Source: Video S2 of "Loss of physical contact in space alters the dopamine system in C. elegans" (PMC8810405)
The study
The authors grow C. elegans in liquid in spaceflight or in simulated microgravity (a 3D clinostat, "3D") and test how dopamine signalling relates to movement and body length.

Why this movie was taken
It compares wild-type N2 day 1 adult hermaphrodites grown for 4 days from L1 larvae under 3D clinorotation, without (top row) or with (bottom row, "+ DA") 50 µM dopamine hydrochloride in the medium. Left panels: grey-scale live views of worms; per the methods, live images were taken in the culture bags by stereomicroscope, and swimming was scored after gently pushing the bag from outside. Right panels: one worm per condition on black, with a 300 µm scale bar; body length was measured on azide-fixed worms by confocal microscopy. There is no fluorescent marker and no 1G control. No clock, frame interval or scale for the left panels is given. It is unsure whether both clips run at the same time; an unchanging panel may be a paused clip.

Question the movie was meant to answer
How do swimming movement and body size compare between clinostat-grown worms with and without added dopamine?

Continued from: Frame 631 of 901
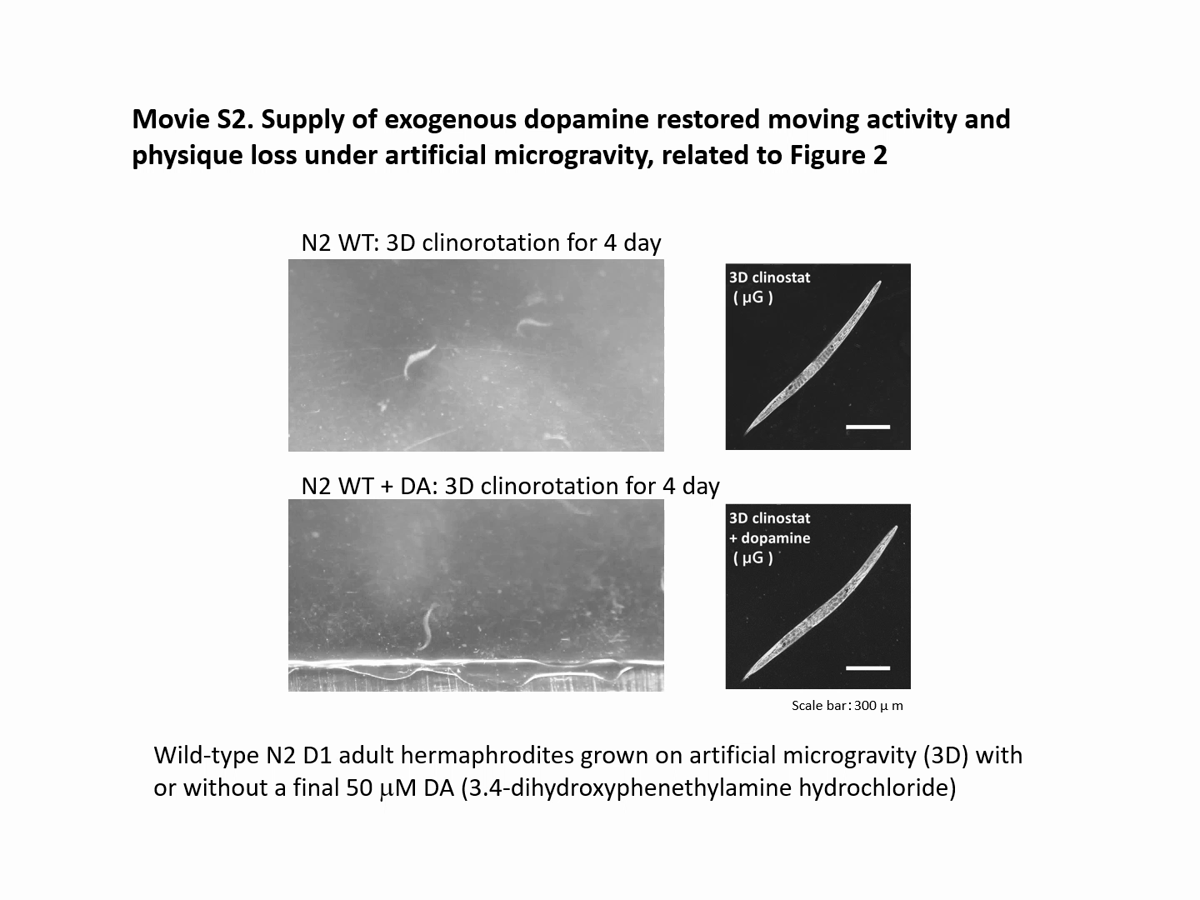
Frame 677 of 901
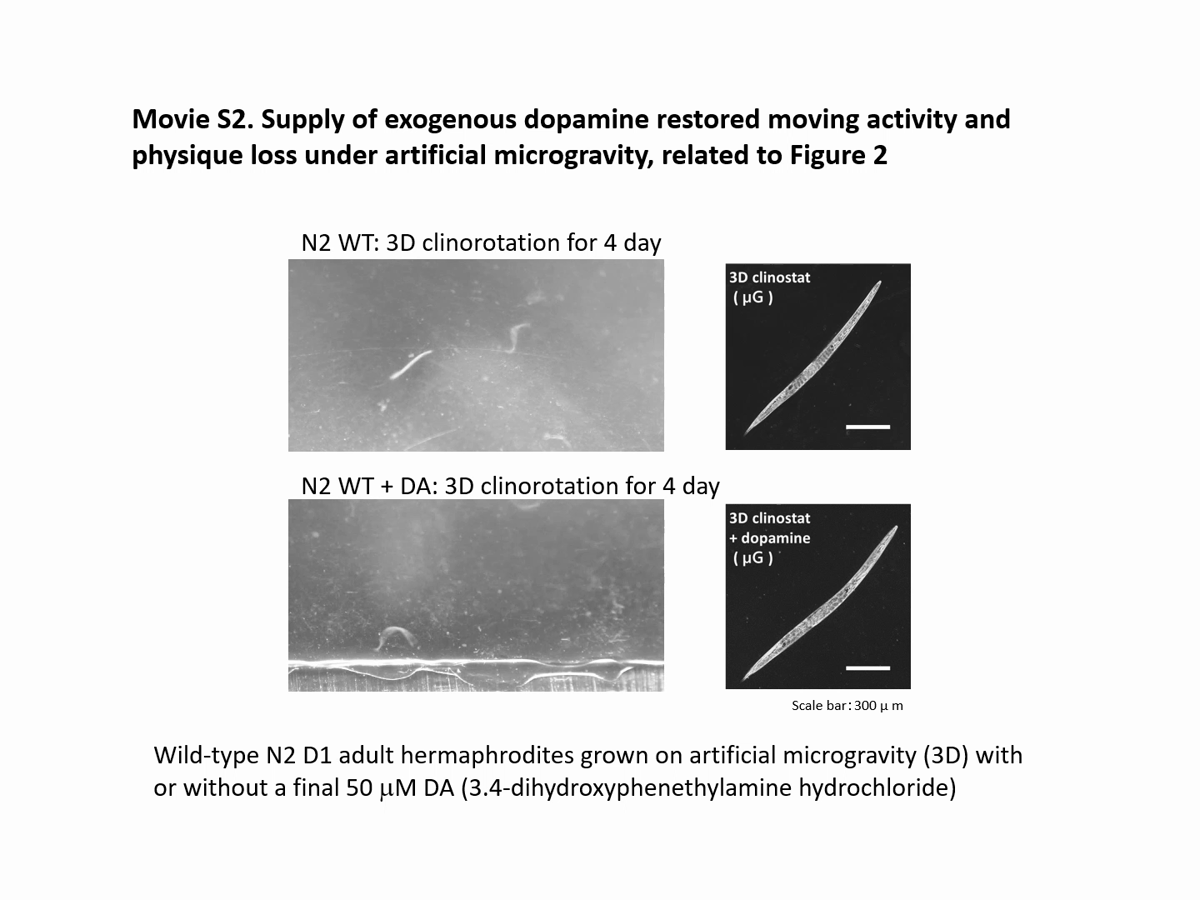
The lowest dopamine-fed worm has returned to a regular swimming rhythm and begins to travel: dorsal and ventral muscles alternate in whole-body bends, arch to U and back, about every 17 frames, and it moves roughly half a body length along the bag edge. Its earlier poor progress therefore went with slow, tight bending; faster strokes with a travelling S between them now give thrust, though flow could help.

The right-hand untreated worm is quicker still, completing about three cycles between hooked arch and U at around 14 frames each. Its bend generator thus runs at full speed without added dopamine.

The lower-left untreated worm also bends deeply, making an arch, a deep U, a nearly straight phase, a second deep U and an arch before straightening. Its strokes are less even than those of its sibling, so vigour differs between these two untreated animals.

With the other dopamine-fed worms largely out of view, this is no test of a group difference, but it does rule out an obligatory loss of fast rhythm in clinostat-grown worms.

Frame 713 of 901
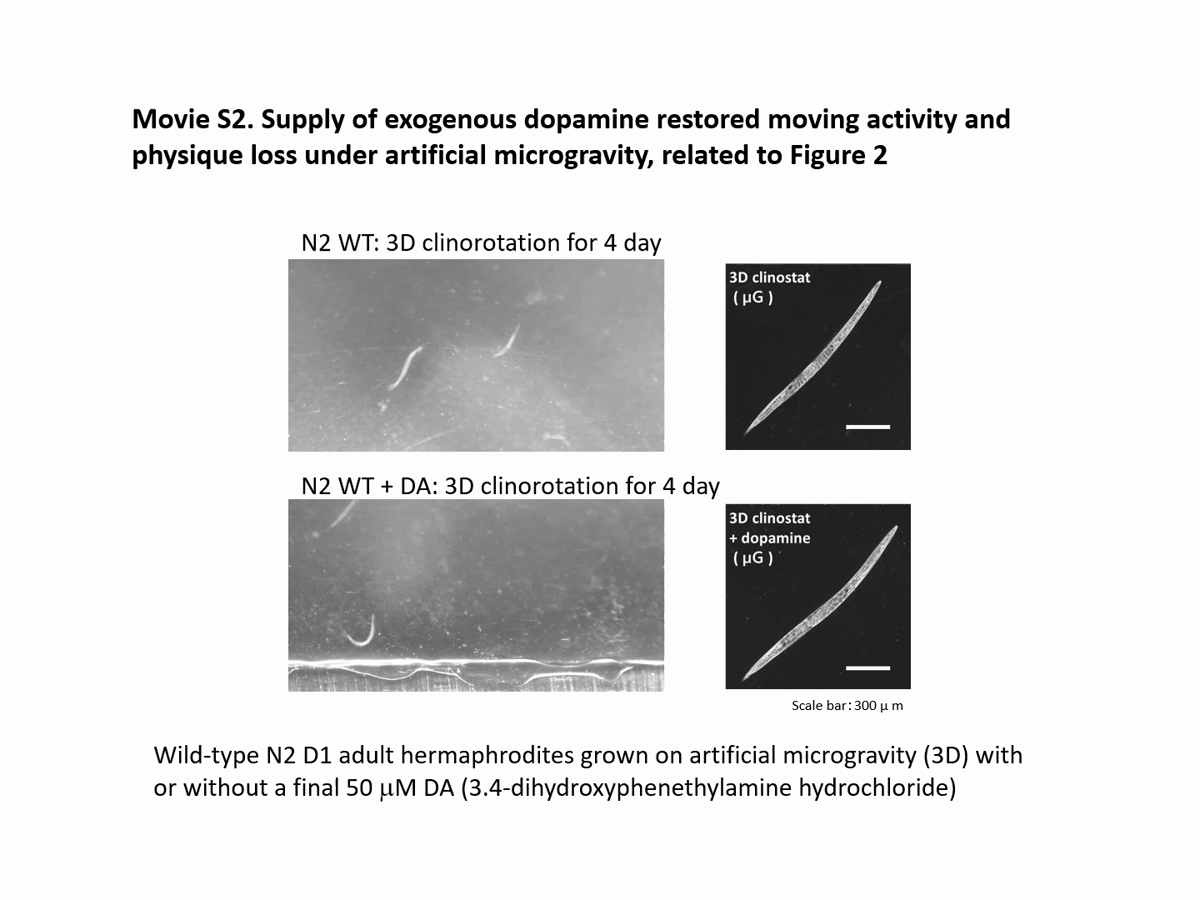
The lower-left untreated worm seems to pause briefly and then restart. Its body stays almost straight, in the same place, through about the first third of the interval while its neighbour completes a full stroke. It then snaps into a deep hook and passes into S-shapes, so neither muscle side is exhausted. Perhaps the rhythm generator, or the command neurons driving it, went quiet for a moment; swimming *C. elegans* are known to alternate spontaneously between beating and resting [PMC7478975]. Bending out of view could mimic so short a gap.

The right-hand untreated worm makes two and a half cycles between U and hooked arch at about 13 frames each, essentially the same rate as the lowest dopamine-fed worm's arch-to-U alternation. Between these two animals, stroke rate shows no dopamine advantage; the difference lies in continuity, for one untreated worm.

The lowest dopamine-fed worm moves on by another half to two-thirds of a body length along the bag edge, so its regular strokes probably give net thrust, though drift could help. A second dopamine-fed worm re-enters at the upper edge, still bending.

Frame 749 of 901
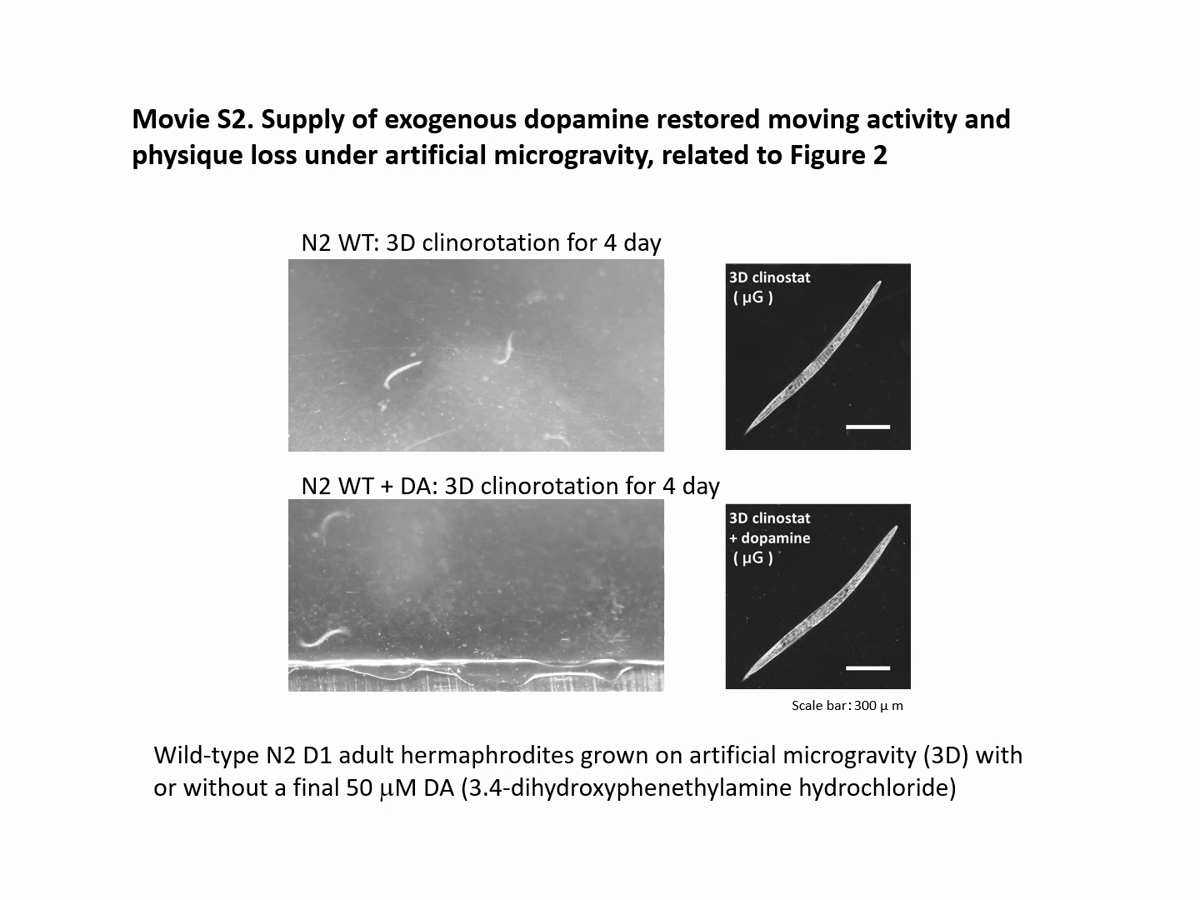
The lowest dopamine-fed worm now turns a fast, regular rhythm into net progress. It alternates U and arch through about three cycles, its later bends relaxing into shallower S-shapes as it moves steadily along the bag edge by most of a body length. The second dopamine-fed worm shifts much less, so drift alone is a weaker explanation, though flow may differ near the edge. The S-shapes fit a bend travelling along the body, which gives directed thrust where symmetrical C-bends mostly cancel.

Without dopamine, the right-hand worm makes roughly two cycles between hooked arch and U. The lower-left worm, past its lull, goes from S to a deep J, back through S to J, then straightens into an arch. Here the lowest treated worm strokes faster than the right-hand untreated one, unlike their near match earlier. Dopamine could support that pace, but strokes may be missed, clip timing is unmatched, and the second treated worm bends both ways less regularly.

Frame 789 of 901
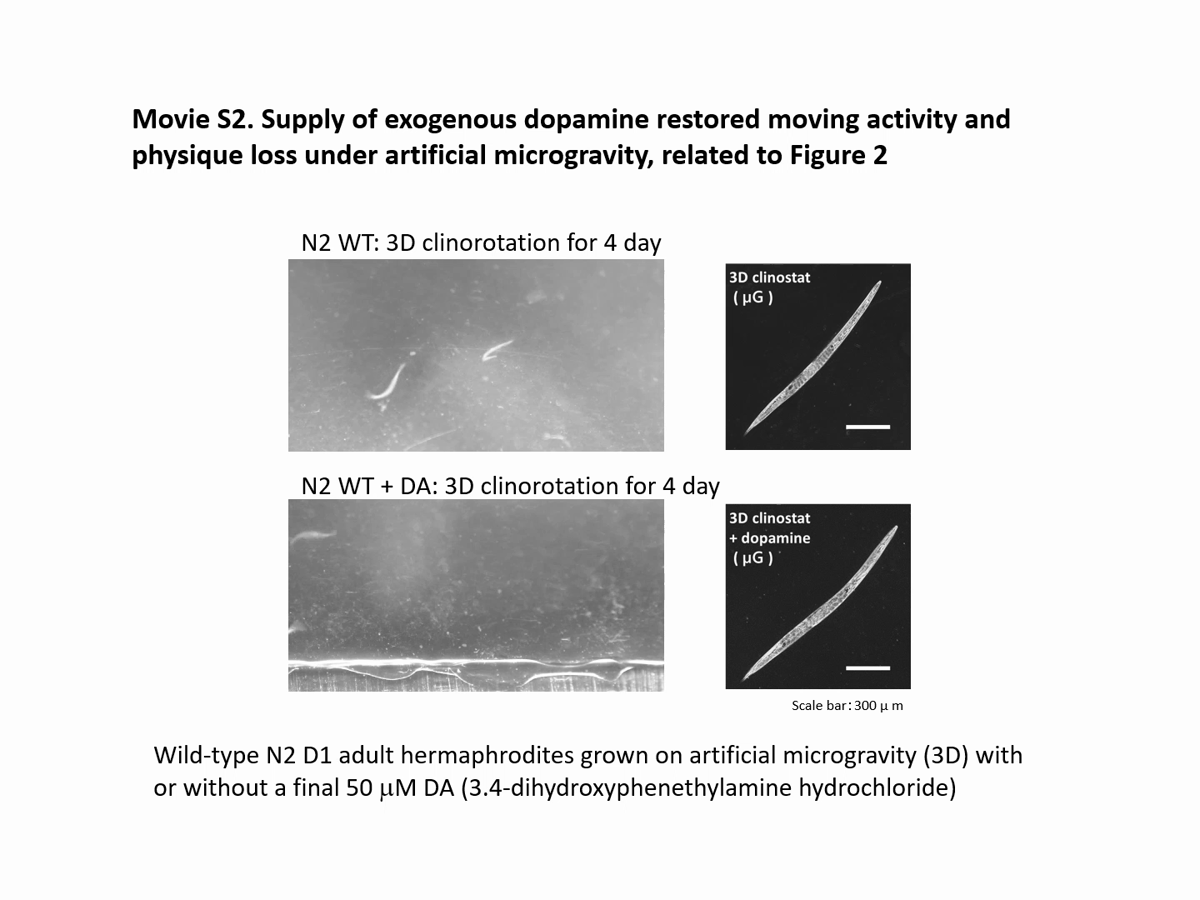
The lowest dopamine-fed worm keeps converting its travelling bends into progress: it alternates U and arch through S-shapes for about two more cycles, still roughly 14 frames each, while moving along the bag edge until it has almost left the view. Its companion also shifts toward the same side by nearly half a body length, so flow in the bag may carry both, on top of any thrust. That companion bends clearly both ways, from hooked arch to deep U, to arch and again to U, with one nearly straight phase, so its earlier irregularity was not a lasting one-sided weakness.

Without dopamine, the lower-left worm reverses from hooked arch to deep U, then lies almost straight for about a dozen frames before curving again into a J, probably another brief lull. The right-hand worm makes about two cycles between arch and U at a pace close to that of the treated worm, then looks shortened and ends sharply hooked; bending out of view probably hides part of its stroke. The treated worms look slightly more continuous here, but two animals per condition cannot establish a dopamine effect.

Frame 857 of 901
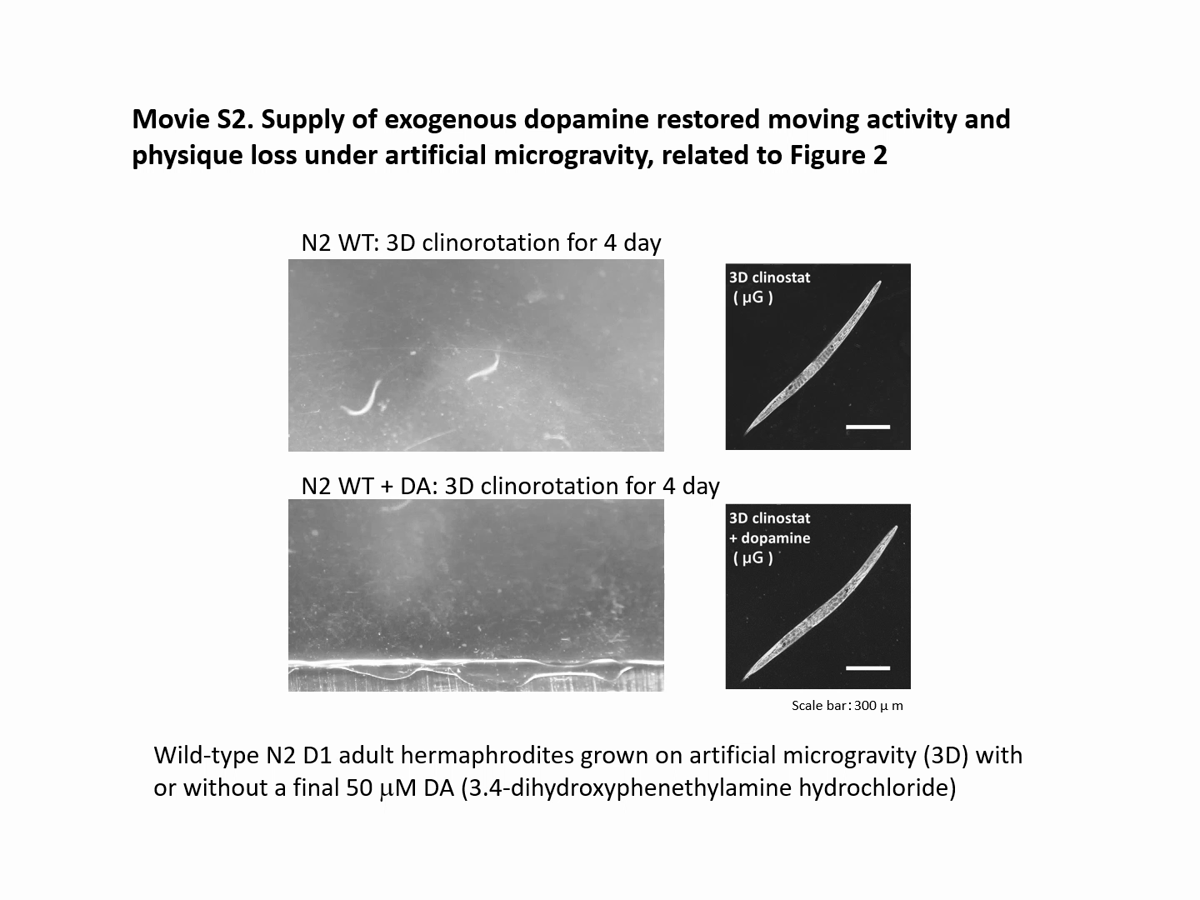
The two untreated worms keep a fast two-sided rhythm to near the end. The right-hand one opens from its hook, lies straight for a moment, and then alternates between hooked arch and U about three times, at 12 to 18 frames per cycle, close to its quickest earlier spells. The lower-left one goes from U to arch and back several times at about 14 to 20 frames per cycle, with a deep C near the middle, then straightens briefly and regains the J. This straight phase ends in a normal stroke, so it is at most a very short lull, and neither animal shows fatigue or loss of drive.

With dopamine, the lowest worm has gone. Its companion still curves and hooks in both directions, but slips out past the same side edge; shared flow could have carried both, although each was also swimming. Another worm shows part of its body at the upper edge, bending repeatedly into a U, too little to score. This interval cannot compare rates, but it shows that vigorous swimming does not require added dopamine.

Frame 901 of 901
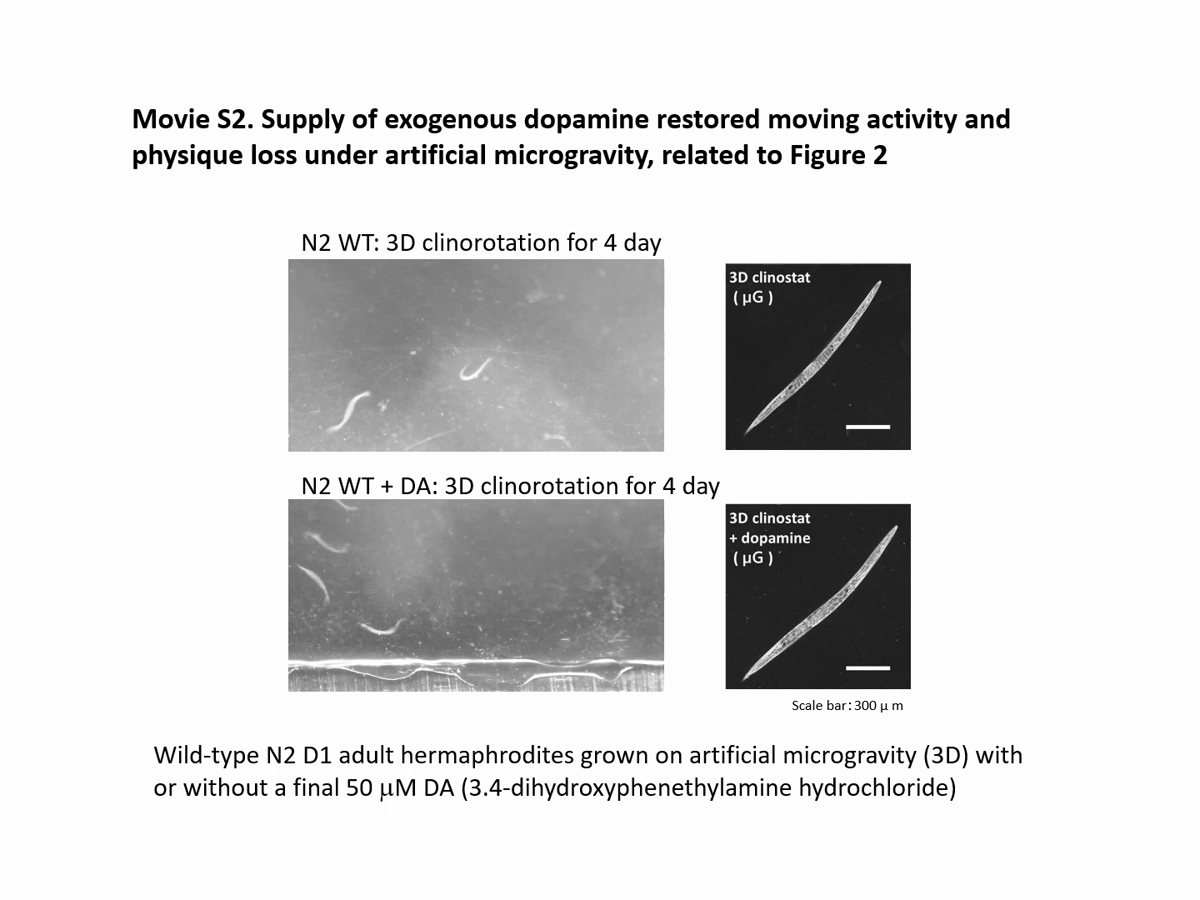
The untreated worms swim to the end, with dorsal and ventral muscles still alternating at about 14 to 19 frames per cycle. The lower-left one flips from a J to an opposite arch and back early in the interval, later makes a deep arch, and ends in an S. The right-hand worm alternates between arch and U and ends in a hooked U.

With dopamine, one worm straightens in from the upper edge, bends both ways and then closes into a ring; such curling is known in swimmers, and an untreated worm also coiled, so it is not specific to either condition. Another appears faintly near the far side. The several worms present in the last view match the opening view and cannot have swum in so abruptly. The clip has restarted, so this is not a burst of activity, and the two conditions' clips need not share timing.

Overall, clinorotated worms keep a working swimming circuit with or without dopamine. Untreated worms had longer slow spells, but the fastest strokes were equal. The longer dopamine-fed worm fits better growth; without a 1G control or more animals, this movie alone cannot show restoration of movement or size.

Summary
*C. elegans* swims by contracting dorsal and ventral body-wall muscles in alternation, as motor neurons pass each bend along the body; dopamine is known to tune this output. The movie gives no time scale, so times are frame numbers. By frames 9–87, worms in both conditions reversed their bends, the quickest about every 12–14 frames. One weak untreated worm bent mainly to one side at first, but bent both ways by 181. Two untreated worms briefly matched strokes and passed each other (87–149). An untreated worm coiled and recovered around 217–255 and again by 567; dopamine-fed worms closed into loops around 425–439 and at 897–899. The lowest dopamine-fed worm slowed from about 12 to 40–45 frames per cycle with tight S-shapes (about 300–560), then sped up to about 14 and moved along the bag edge (677–789), though flow may have helped. The untreated worms in view also slowed (about 360–560) and recovered to about 14–19. Untreated worms swam to the end; most dopamine-fed worms left view by 857, and frame 901 repeats the first dopamine view, so that clip restarted. The fixed worms never changed.

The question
The movie answers this partly. Movement: both groups swim with two-sided, travelling bends, and their best stroke rates are equal (about 14 frames per cycle in an untreated worm at 585–715 and in a treated worm at 637–785). Held frames recur at the same spacing in both clips, so they probably share a frame rate; if played in real time at 30 frames per second, which is a guess, this is about 2 Hz, normal for swimming. The groups differ more in steadiness: in frames 165–345 two of three treated worms cycled in 14–16 frames (the third in about 30) against about 18–24 for untreated worms, and in 421–567 only treated worms kept a fast rhythm. This fits somewhat higher activity with dopamine, but with about three worms followed per condition and unmatched clip timing it is only a hint. Size: the dopamine-fed worm is about 7% longer and about a tenth wider (frame 1 onward), which fits greater growth but is one animal per condition. Restoration, as the movie title claims, cannot be judged without 1G worms.

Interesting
1. The lowest dopamine-fed worm slowed three- to fourfold, bent more tightly and later recovered (300–640), while its companions stayed fast. Load from the bag film could shift swimming toward a crawl-like pattern, as load does in other work [PMC4277086]; arousal or dopamine could too. I am sure of the slowing, unsure of the cause. Record depth and distance from the film while counting bends, with *dop-1*, *dop-3* and *dop-4* mutants.

2. One untreated worm coiled twice (217–255, 505–567), and dopamine-fed worms also closed into loops (425–439, 897–899). Swimmers are known to curl into an O or a 6 [PMC4102393], so this may be normal, a turn, or weak inhibition of the contracting side. Count coils per worm in both conditions and 1G, identify the head, and image calcium in both muscle sides.

3. Fast spells were alike, but slow spells were longer in untreated worms (360–560), and one paused for about a stroke (677–689). Clinorotation might affect how steadily worms swim more than their top rate, with dopamine sustaining it. Confidence is low, since a treated worm also had lulls (35–49, 285–312). Score time spent slow separately from peak bend rate in many worms, with 1G controls.

